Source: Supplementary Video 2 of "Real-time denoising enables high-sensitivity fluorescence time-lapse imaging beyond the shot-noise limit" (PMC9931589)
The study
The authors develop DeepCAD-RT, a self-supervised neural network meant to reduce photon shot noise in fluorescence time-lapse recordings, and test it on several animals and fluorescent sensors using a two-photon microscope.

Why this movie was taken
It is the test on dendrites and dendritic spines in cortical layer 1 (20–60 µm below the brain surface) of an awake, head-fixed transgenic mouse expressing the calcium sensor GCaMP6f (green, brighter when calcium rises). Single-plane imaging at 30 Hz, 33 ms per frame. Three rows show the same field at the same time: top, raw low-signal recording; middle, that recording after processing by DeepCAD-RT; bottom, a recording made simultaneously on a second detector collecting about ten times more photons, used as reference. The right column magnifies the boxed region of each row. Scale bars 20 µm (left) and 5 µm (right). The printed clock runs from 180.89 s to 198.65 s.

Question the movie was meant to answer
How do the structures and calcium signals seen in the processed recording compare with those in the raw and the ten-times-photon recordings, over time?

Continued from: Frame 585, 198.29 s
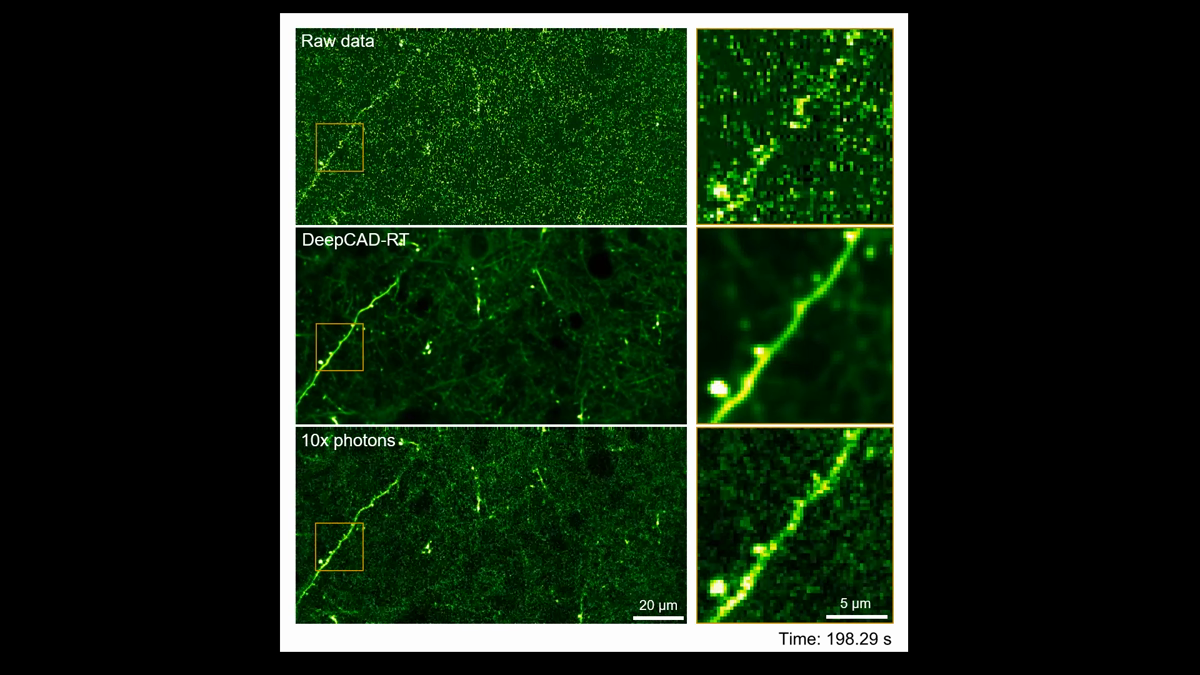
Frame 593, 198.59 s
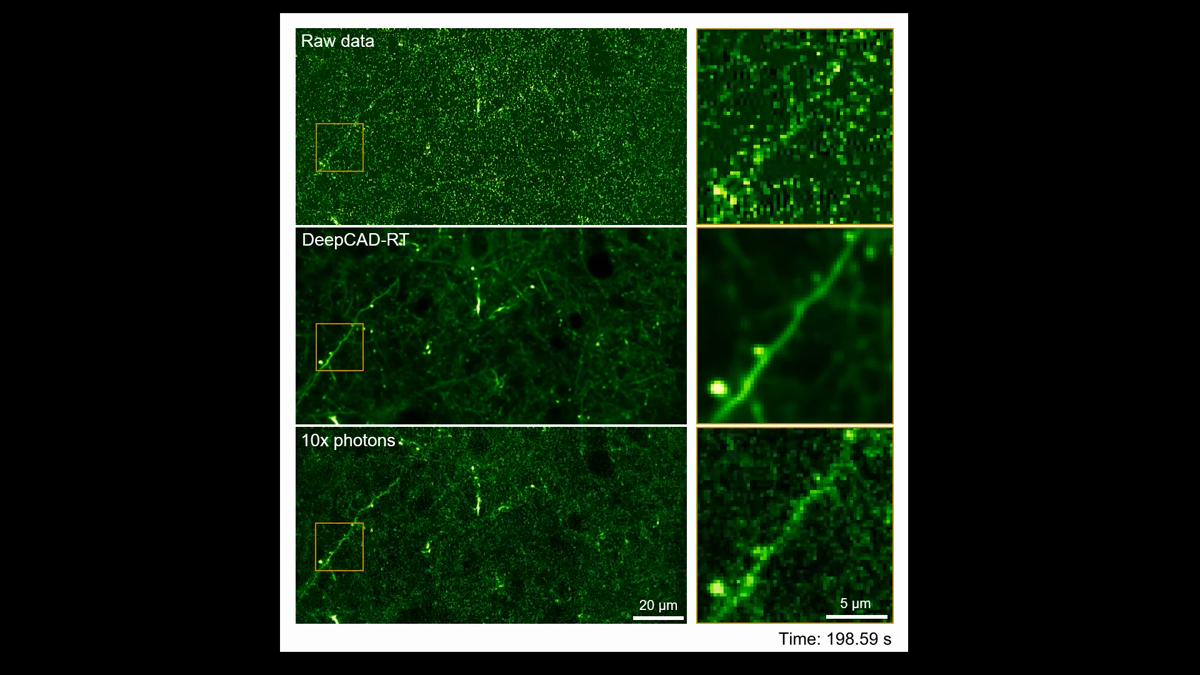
The first dendrite has ended its third spike or burst and is clearing calcium. Its GCaMP6f signal peaks around 198.33 s, then falls along the whole visible branch by 198.59 s with no reload or leading end, as in the earlier two events. Calcium entry has therefore probably stopped throughout the branch, leaving pumps and sensor unbinding to set the decline, again with a time constant near 0.3 s. The large head stays brighter than the shaft but is now leaving display maximum in the processed and reference rows. The touching head also stays above the shaft and falls at about the shaft's rate. The large head's lag recurs after each event, but a signal that starts above display maximum must stay bright longest, so slow clearance is not needed. In other cortical neurons spines even clear calcium faster than their dendrites (PMC2034355).

Other neurites load as this one empties. The upright mid-field process stays strongly loaded, visible even in raw, while an oblique neurite of about 20 µm beside it lights from roughly 198.49 s and the earlier 12 µm process fades. The reference confirms the oblique neurite only in patches, so its continuous outline after processing is less certain.

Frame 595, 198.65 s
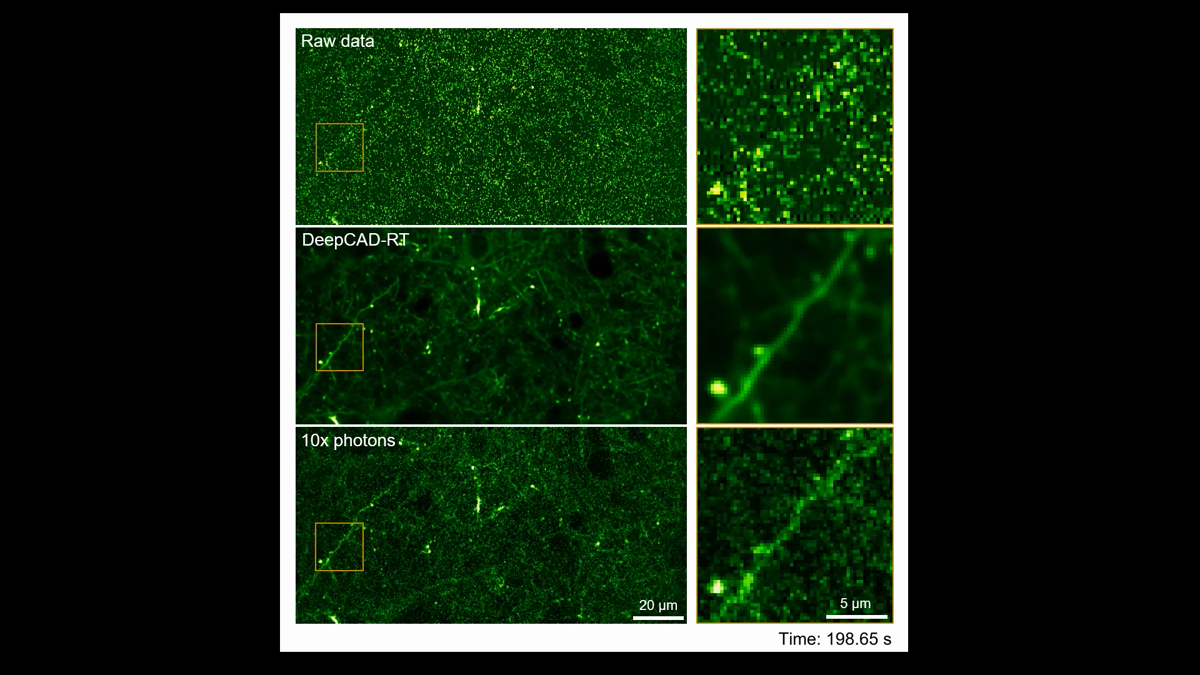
The first dendrite is still clearing the calcium from its third spike or burst. Over these 0.06 s its GCaMP6f signal falls by about a fifth along the whole visible branch in the processed and reference rows, with no reload. This is the uniform decline expected when pumping and sensor unbinding outpace calcium entry. The touching head fades with the shaft, and after processing the large head falls too. In the reference the large head varies from frame to frame but is well below its level at 198.5 s, so it has left display maximum and is following the branch down. It stays far brighter than the shaft and is the only part of this dendrite that raw still shows clearly, which a larger calcium rise or more sensor can explain; continuing synaptic input remains possible.

Elsewhere, the upright mid-field process stays loaded. The oblique neurite beside it persists, with a brighter segment and end punctum in the reference, but its continuous outline is still unconfirmed. The movie ends before the dendrite returns to rest.

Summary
Layer 1 is a felt of dendritic tufts and axons whose branches load with calcium in groups, each on its own schedule. Voltage-gated entry during back-propagating or dendritic spikes is the likeliest cause of the branch-wide events; pumps and GCaMP6f unbinding then set the decline. One dendrite, about 70 µm of it in plane, shows this best. It was near rest until about 182.95 s, peaked near 183.2 s, reloaded from about 183.75 s and reached a plateau by 183.98 s. It cleared with a time constant near 0.3 s, was at rest by about 185.3 s and made no visible branch-wide event for nearly 13 s. A weaker event began about 198.06 s, peaked near 198.33 s and was still clearing at 198.65 s. No front was resolved. Heads beside the shaft, probably spines, joined in, and the largest also fired almost alone near 184.75 s. A second dendrite fired with a neurite 90 µm away at 183.58 s and again near 195.0 s. Five other short neurites rose together near 184.5, 185.3 and 194.65 s.

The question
The movie answers it clearly for strong signals and partly for weak ones. At 183.84 s the processed row recovers the dendrite, its clearest heads and distant active neurites, and the ten-times-photon row confirms them; raw shows broken traces. Over time, the dendrite's and large head's signals after processing follow the reference closely (correlation 0.98, against 0.92–0.94 for raw). For two small heads the gain is larger (0.88–0.95 against about 0.7). Rises and falls fall in the same order with no consistent delay, and fading agrees too (195.21 s). Limits remain. Processing smooths a shaft that looks beaded in the reference (198.65 s), outlines weak processes without firm support (180.89, 191.27 s), shows signal slightly early (198.03–198.06 s) and under-reports a small protrusion (198.13–198.29 s). Absolute calcium was not measured, and saturation hides peaks of the large head.

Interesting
First, the large head roughly doubled its signal near 184.75 s while the shaft barely changed. It may be a spine receiving synaptic input, or another cell's bouton. The event is certain, its cause is not; the head's long glow after bursts can be explained by clipping. Filling the dendrite with a structural dye would reveal a neck; glutamate imaging or uncaging would test input.

Second, two puncta on the dendrite's path light together near 186.5 and 195.0 s while it is dark, the second time with a neighbouring shaft. They may be boutons of a passing axon or spines of another branch; whether they join the dendrite's own events is hidden by its light. Volume imaging with separate pre- and postsynaptic labels would decide.

Third, five neurites up to about 120 µm apart share one time course. Sibling tuft branches of layer 5 neurons are that well correlated in other work (PMC6974354), so one cell is my best guess; shared input is the alternative. No sideways shift accompanies these events and neighbours fade at the same moment, but purely axial movement is not excluded. Sparse labelling with a calcium-insensitive second marker and several planes would separate these.

